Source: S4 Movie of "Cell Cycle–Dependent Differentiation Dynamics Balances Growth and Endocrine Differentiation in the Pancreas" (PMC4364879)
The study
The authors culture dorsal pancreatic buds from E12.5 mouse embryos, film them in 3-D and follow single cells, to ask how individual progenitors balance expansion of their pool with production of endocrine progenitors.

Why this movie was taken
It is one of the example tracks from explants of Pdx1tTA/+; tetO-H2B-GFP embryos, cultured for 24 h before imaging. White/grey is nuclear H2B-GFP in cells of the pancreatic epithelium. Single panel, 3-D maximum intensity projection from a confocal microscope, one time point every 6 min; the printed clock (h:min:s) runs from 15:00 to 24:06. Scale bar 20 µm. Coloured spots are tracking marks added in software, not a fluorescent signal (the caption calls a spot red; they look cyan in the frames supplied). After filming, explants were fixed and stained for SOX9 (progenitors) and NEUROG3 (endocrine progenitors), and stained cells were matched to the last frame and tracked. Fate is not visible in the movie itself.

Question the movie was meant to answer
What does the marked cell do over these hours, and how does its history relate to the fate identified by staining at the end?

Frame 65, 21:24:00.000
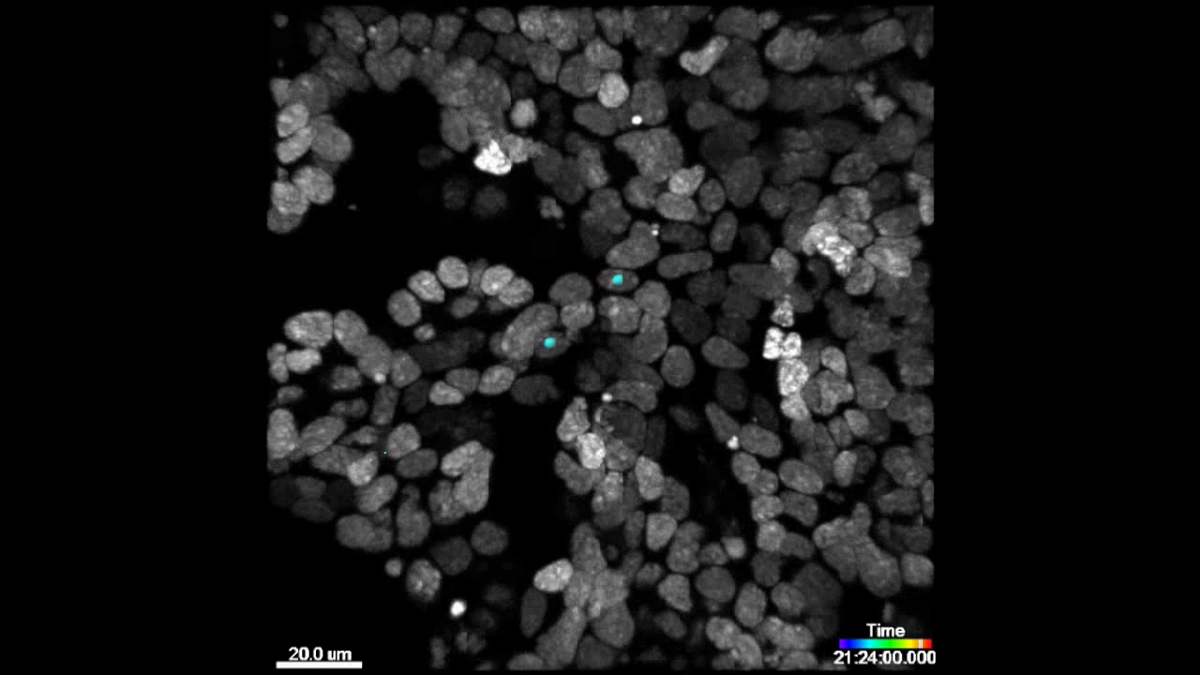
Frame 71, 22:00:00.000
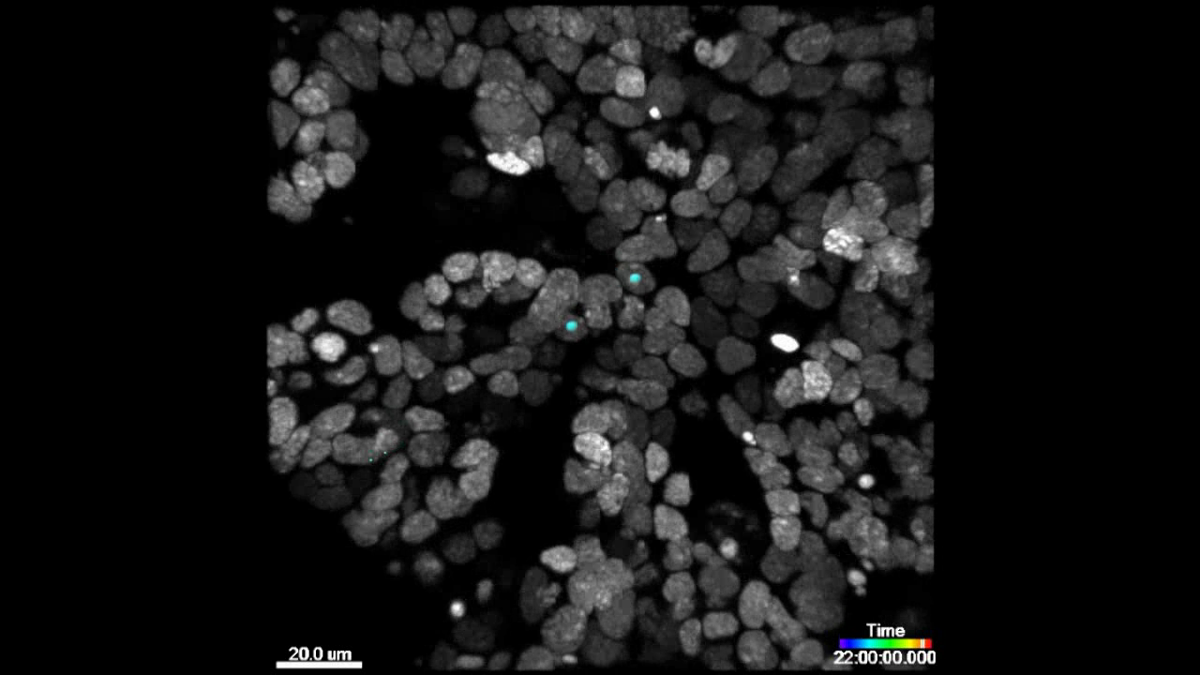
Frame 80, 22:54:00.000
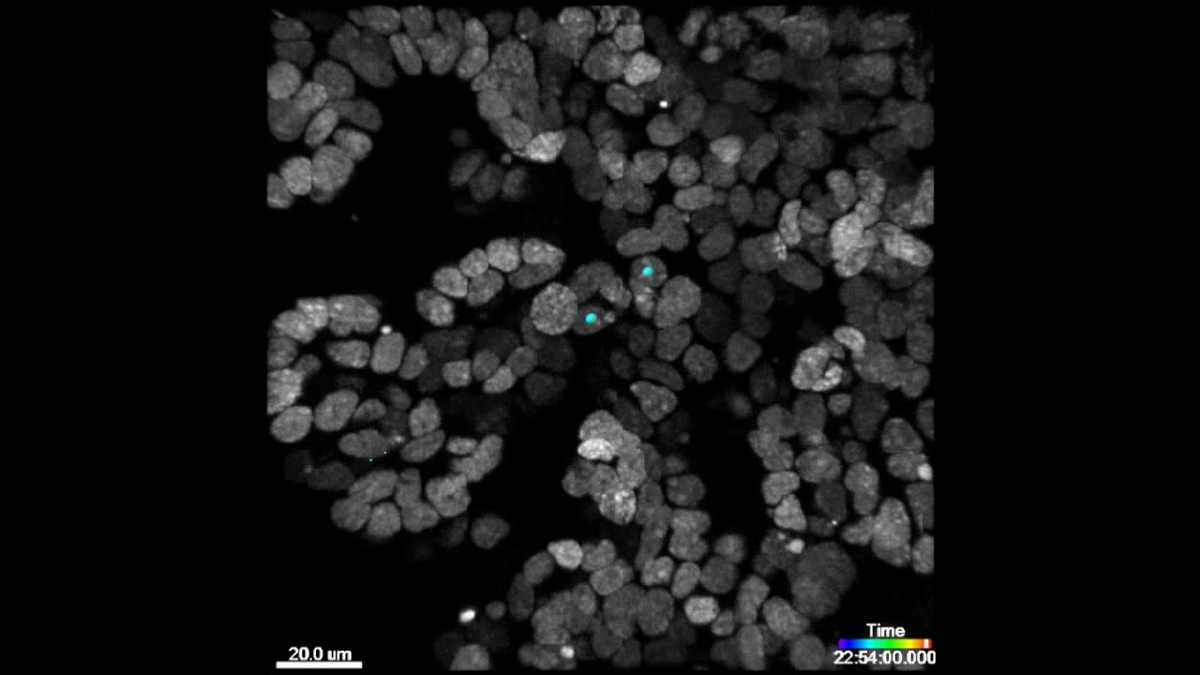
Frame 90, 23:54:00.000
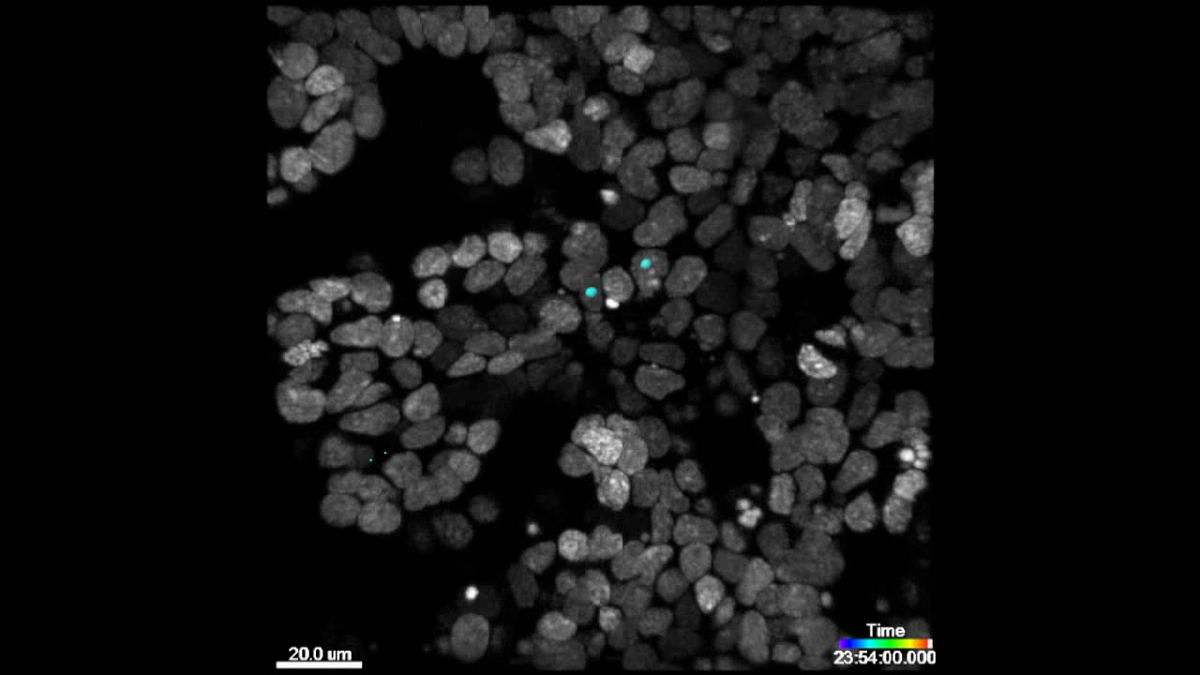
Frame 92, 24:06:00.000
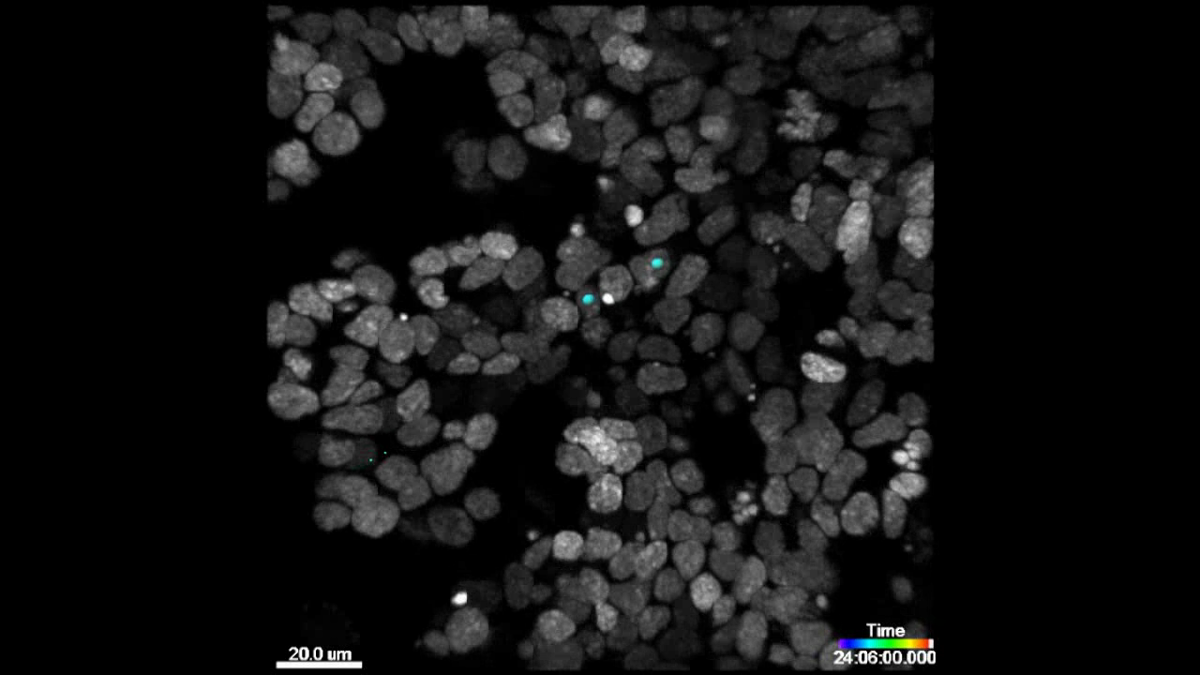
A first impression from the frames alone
The sisters are brought closer just as an adjacent cell divides: neighbour mitoses may drive their pause-and-step movement. Seen: the sisters are about 17 µm apart at 22:54 and 23:00, but about 13 µm at 23:18, mostly because the lower one moves. In that interval its large neighbour goes from chromosome clumps to two sets about 13 µm apart at 23:12. Earlier separation steps (to about 22 µm by 20:00, 26 µm by 20:48) also follow divisions near the upper daughter at 19:42 and 20:18. Known: cells round up and elongate forcefully in mitosis and can displace neighbours. Inference: sister spacing, and so which neighbours each can signal to, may be set partly by chance local divisions and not by the sisters' own behaviour. The notes blamed tissue deformation or nuclear shifting but named no trigger.

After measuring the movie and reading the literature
Do dividing neighbours shift a sister pair's spacing?
Two sister cells in a mouse pancreas explant moved about 4 µm closer as a touching cell divided, but across 7 nearby divisions in three movies sisters drew together in some cases and apart in others, so a push by dividing neighbours is not shown.

Against the claim first. Of three divisions named in this movie, one fits. The test that would show cause, mitotic arrest with 3-D tracks, cannot be run from these files. The test of an outward push came out against it: the nearest sister moved away from the dividing cell in 3 of 7 events.

Progenitors in the developing pancreas share a crowded, moving epithelium, and a dividing cell could shove its neighbours. The late event is real: both sisters of this NEUROG3+ pair (Fig 1J-N) came from 17.1 to 13.3 µm apart between 23:00 and 23:18, almost all by the lower sister, whose touching neighbour reached anaphase at 23:12. It ranks 8th of 52 three-frame changes, and a longer approach earlier, from 26.4 to 17.1 µm, happened while the same neighbour was in interphase. The lower sister was already moving at 22:48-23:00, and the distance was regained by 24:00.

The earlier steps were made mostly by the sister far from the credited divisions, while the near sister moved toward the one at 19:42. Within this movie, distance changes were no larger near the three anaphases than elsewhere (p=0.74).

The other movies make the picture less one-sided. In S3 the red pair made its largest approach, 5.6 µm, as the blue cell divided beside it. In S7, two nearby divisions went with approaches of 7.3 and 7.5 µm and a third with separation. Pooled over 7 divisions, the size of the change exceeds that at shifted times (p=0.015-0.043 in three windows), while its sign is not stable (p=0.026, 0.11, 0.56). S7 also has approaches of about 10-12 µm with no division seen beside the pair. Divisions were marked by eye with the distances known, so this is a lead and not a result.

What is seen: one clear coincidence here, and a weak pooled association in three pairs. What is untested: cause, mechanism, and any effect on signalling or fate. My preferred reading is general movement of a fluid tissue (about 60%), with a modest contribution from nearby mitoses in either direction possible (about 30%).

The source paper calls the cells highly dynamic and plots end-point sister distance (S8 Fig); S2 Table gives counts only. Nearest is PMC5702049, where neighbours, and sometimes nearby mitotic daughters, separate sisters in gut organoids. Blind mitosis calls and 3-D tracks over many pairs would decide it.

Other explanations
1. Nearby mitoses raise sister movement in either direction (rounding, gap filling, reinsertion of daughters): about 30%. For: pooled size test, p=0.015-0.043, n=7; S3 frames 45-48 is the largest of 52 changes (-5.6 µm); S7 60-63 (-7.3) and 98-101 (-7.5) rank 5th and 4th of 142. Against: no excess in S4; sign inconsistent; equally large moves without division; not blind. 
2. Neighbour mitosis pushes the sister outward, as proposed: about 7%. For: S4 frame 83, perpendicular to the division axis (about 80 degrees); S3 near red sister +0.8 µm and far red sister about +1.5 µm over frames 47-49, within or near jitter. Against: 3 of 7 away; at S4 frame 48, -4.2 µm; after S7 frame 60 the nearest sister moves 4.9 µm toward the division; the S3 blue mother moves about 4.7 µm toward the red division at frames 30-31. 
3. Projection, stitching or tracking artefact as the whole cause: about 3%; as a contributor, likely. Scanning takes 5.5 of each 6 min; B jumps 5.9 µm at frame 71 with 1.2 µm of global flow; the field changes abruptly at frame 46. Against: A's nucleus visibly shifts with its spot. 
4. Sister-intrinsic movement or attraction: not separable from 1 and from general movement with nuclear tracks only.

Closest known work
PMC5702049 (opened in part; intestinal organoids, H2B-GFP), the nearest: sisters stay adjacent or are separated by neighbours; 72.8% of separations by moving interphase cells, 27.2% by intercalating daughters of nearby mitoses. Same: spacing depends partly on neighbours and their divisions. Differs: gut, within 2 h of cytokinesis, separation and not approach. Left as new: only a possible link, hours later, in pancreatic progenitor pairs.
PMC12324399 (opened in part; preprint, organoids and model): neighbour exchanges cluster near mitotic cells, mainly when daughters reinsert. Does not follow sister pairs.
PMC5931692 (opened in part; cortex): rounding cells push neighbouring processes, which recoil and move the mother's own daughters; direct soma pushing not supported.
PMC11805742 (opened, a check, no passage matched; abstract): acinar-ductal rearrangement in pancreas, background movement.
PMC8570695 and PMC7538155 (abstracts only): neighbour exchange in lung; nuclear crowding from divisions in retina.

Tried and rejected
S4-only shuffle: no excess. Outward flow in rings: none, but weak test. Contributions of each sister: reject the 19:42 and 20:18 attributions. Pooling only the two approaches chosen after seeing them gave p=0.004; replaced by the 7-event test, because the same four S4 and S3 events together gave p=0.16. Outward push by the nearest sister's displacement: 3 of 7. Values printed as 'without discovery event' in a check compare six events with a seven-event null, so they are not used. Not run: 3-D tracks, blind mitosis calling, all-nuclei tracking, S6, mitotic arrest. S7 was scaled with 87 px per 20 µm; its bar measures 89, a 2% difference.

